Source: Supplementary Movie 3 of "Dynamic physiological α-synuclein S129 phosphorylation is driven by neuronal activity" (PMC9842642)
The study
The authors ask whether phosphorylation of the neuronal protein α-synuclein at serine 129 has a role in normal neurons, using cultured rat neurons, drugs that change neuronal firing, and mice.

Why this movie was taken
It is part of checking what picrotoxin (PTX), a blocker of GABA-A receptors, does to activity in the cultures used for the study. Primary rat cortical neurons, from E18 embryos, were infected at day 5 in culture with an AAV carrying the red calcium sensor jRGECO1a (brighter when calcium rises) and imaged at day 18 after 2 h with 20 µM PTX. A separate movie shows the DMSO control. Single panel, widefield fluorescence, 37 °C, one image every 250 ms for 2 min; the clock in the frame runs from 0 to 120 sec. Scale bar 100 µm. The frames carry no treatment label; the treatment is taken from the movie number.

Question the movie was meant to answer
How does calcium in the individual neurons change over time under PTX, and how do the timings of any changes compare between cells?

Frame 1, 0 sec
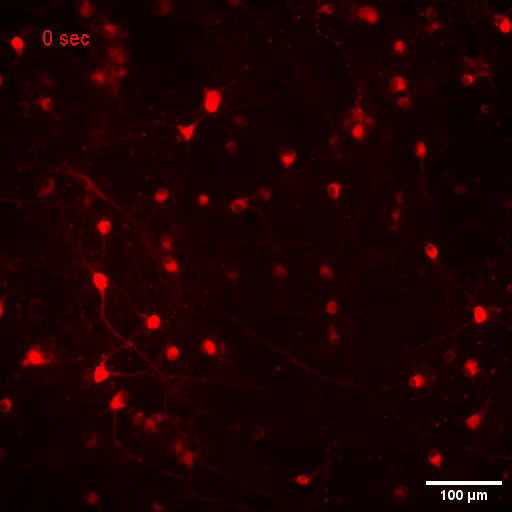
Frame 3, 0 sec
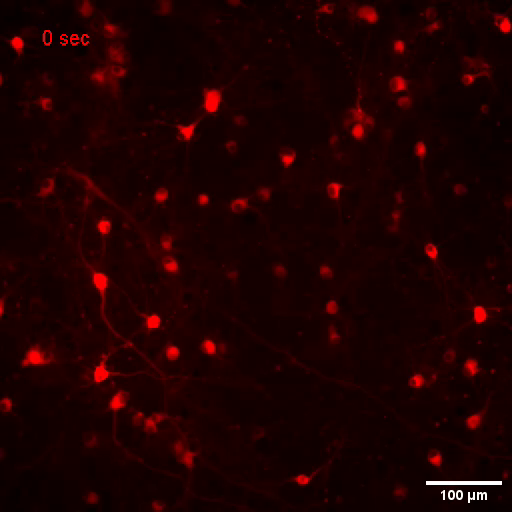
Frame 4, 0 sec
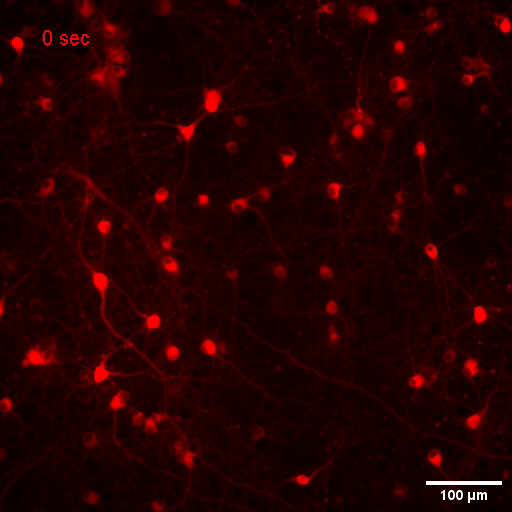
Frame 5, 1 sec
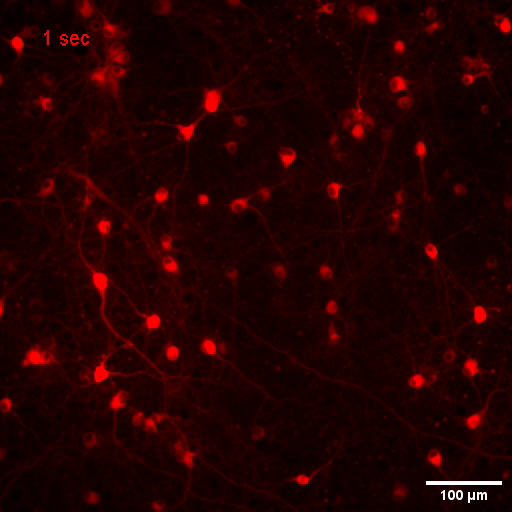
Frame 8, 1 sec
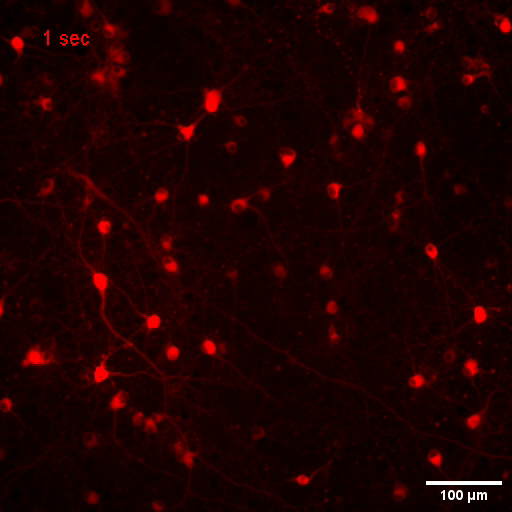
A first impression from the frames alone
Clock-like network rhythm with no long silence or visibly skipped burst. The frames show 52 shared bursts in two minutes, about 2.3 s apart, with intervals varying by only about 1.5%; the kymograph stripes are evenly spaced throughout. Cortical cultures with GABA-A receptors blocked are reported to fire in series broken by long silences, becoming nearly periodic in a model only when excitability is strong (PMC3795681). I infer a nearly deterministic recovery process, such as vesicle refilling, decay of a potassium current or a pacemaker current, setting the interval rather than chance ignition. The movie does not identify which.

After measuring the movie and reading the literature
One culture's very regular bursts under picrotoxin
With inhibition blocked, neurons across one filmed field lit up together every 2.31 seconds, 52 times in two minutes with only about 1.4% variation, but the same paper's electrode recording under the same drug is slower and about nine times less regular, so this is an unusually tight example of a known rhythm.

What could not be tested comes first: there is one PTX movie of one field for two minutes, and no experiment perturbs the rhythm. Its cause, its persistence and its generality are therefore open.

What is seen is firm. The field brightens 52 times, with 51 of 51 intervals between 2.2 and 2.4 s and no gap. Timed finer than a frame, the mean is 2.314 s and CV 1.4-1.5%; simulation puts the true CV near 1.3% and the method floor at 0.6%. Intervals from the two field halves correlate at 0.97, so the jitter is shared. Among well-measured cell regions, 91 of 92 never dropped below 30% of their usual response, and all 92 injected skips were detected. After neuropil subtraction 48 of 51 or 37 of 38 passed, but most regions then became too weak to judge, and in a stricter count only 81% kept every burst above half of normal. So absence of skipping is firm for the network and less so for single cells. In the DMSO movie, events are irregular (CV 0.28-0.60).

The reading as a recovery-timed oscillator is plausible but inferred. Such low variability leaves little room for chance waiting in this recording. Larger bursts tend to precede longer waits (rho about 0.33, p about 0.02), but the effect would not survive correction for the tests made. The preceding interval does not predict burst size. Timing errors may accumulate less than expected from independent intervals, which would hint at a pacemaker, but p is 0.03-0.08 and serial correlation is weak. Depletion, adaptation and pacemaker current are not separated.

The strongest evidence against generality is in the paper itself. Its PTX electrode plot shows 22 bursts about 13.5 s apart with CV about 0.13, six times slower and about nine times looser than the movie; bin and reading error alone would give about 0.04. Preparation and time in drug may differ. That trace too has no long silence or clustered series, in five minutes.

The paper plots a narrow PTX event rate and a synchrony constant but does not discuss interval regularity in the passages read. The nearest paper already states that blocking inhibition in mature cultures makes bursting more regular and links it to transmitter exhaustion, though with longer intervals. The bicuculline cortical study quoted by the first reader describes a clustered regime whose model turns nearly periodic when excitability is strong; another calls bicuculline burst frequency non-stochastic, and one reports fluctuating timing. What remains new is one number from one culture.

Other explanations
1. Intrinsic oscillator or pacemaker cells (persistent sodium, Ih) entraining the network: about 0.25 as main account, and could coexist. For: summed intervals spread less than independent ones (16-interval SD 0.057 s against shuffled median 0.102 s; p 0.03-0.05). Against: p 0.08 with 10 ms timing noise allowed; lag-1 serial correlation weak and estimator-dependent (-0.23, -0.14, -0.13). Inconclusive.
2. External clock or optical artefact: under 0.03. Against: 0.03 s jitter, fast-rise slow-decay waveform, region-dependent amplitude, absent from control.
3. Frame sampling making a loose rhythm look tight: under 0.02. Against: simulated recovery of known jitter.
4. Chance ignition after a refractory period: under 0.03 here; the refractory time would have to fill about 98% of the interval (inference).
5. An unusually regular culture or window: about 0.6, compatible with any mechanism above. For: PTX MEA CV 0.13, six times slower. Against: preparation, method and time in drug may differ between the two.

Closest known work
Nearest: PMC3866384 (opened), calcium imaging of neuronal cultures. Same: high periodicity by two weeks; blocking inhibition in cultures older than a week gives higher regularity, attributed to exhausting the transmitter pool. Differs: intervals longer (about 10-20 s after DIV 8), and blocking inhibition lengthens them, whereas PTX here goes with faster bursts than DMSO; no CV near 1% in the passages read. Left as new: a number only, CV about 1.3% at 2.3 s in one culture.
PMC3795681 (opened): seven bicuculline cortical cultures; series of bursts with long silences, CV about 0.5 between series; model nearly periodic under strong excitability; depression plus adaptation.
PMC5808224 (opened): very regular bursting from coupled adaptive oscillators, citing Penn 2016 (not opened).
PMC8508770 (opened): bicuculline hippocampal cultures; burst frequency stable over 30 min and called non-stochastic, mechanism unrevealed.
PMC12347522 (opened): bicuculline hippocampal culture, 0.08-0.1 Hz, timing said to fluctuate chaotically.
PMC3704913 (opened): rat cortical cultures, strikingly regular bursts without drug.
PMC6742722 (opened): background on periodic bursts; no comparable CV in passages read.

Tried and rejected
Repeated or looped frames, saturation; lamp flicker and sampling-made regularity; interval drift: none. Amplitude to next interval: 0.46 fell to 0.32-0.33. Preceding interval to amplitude: none. Jitter accumulation: inconclusive. Quadrant onset offsets up to 13 ms: no propagation claim at 250 ms per frame. Single-cell skipping: rare dips only (1 of 4600, 3 of 2550, 1 of 1900 events), not consistent across subtraction levels, so not claimed as skips. Could not be run: longer recordings, more cultures, drug or stimulus tests.

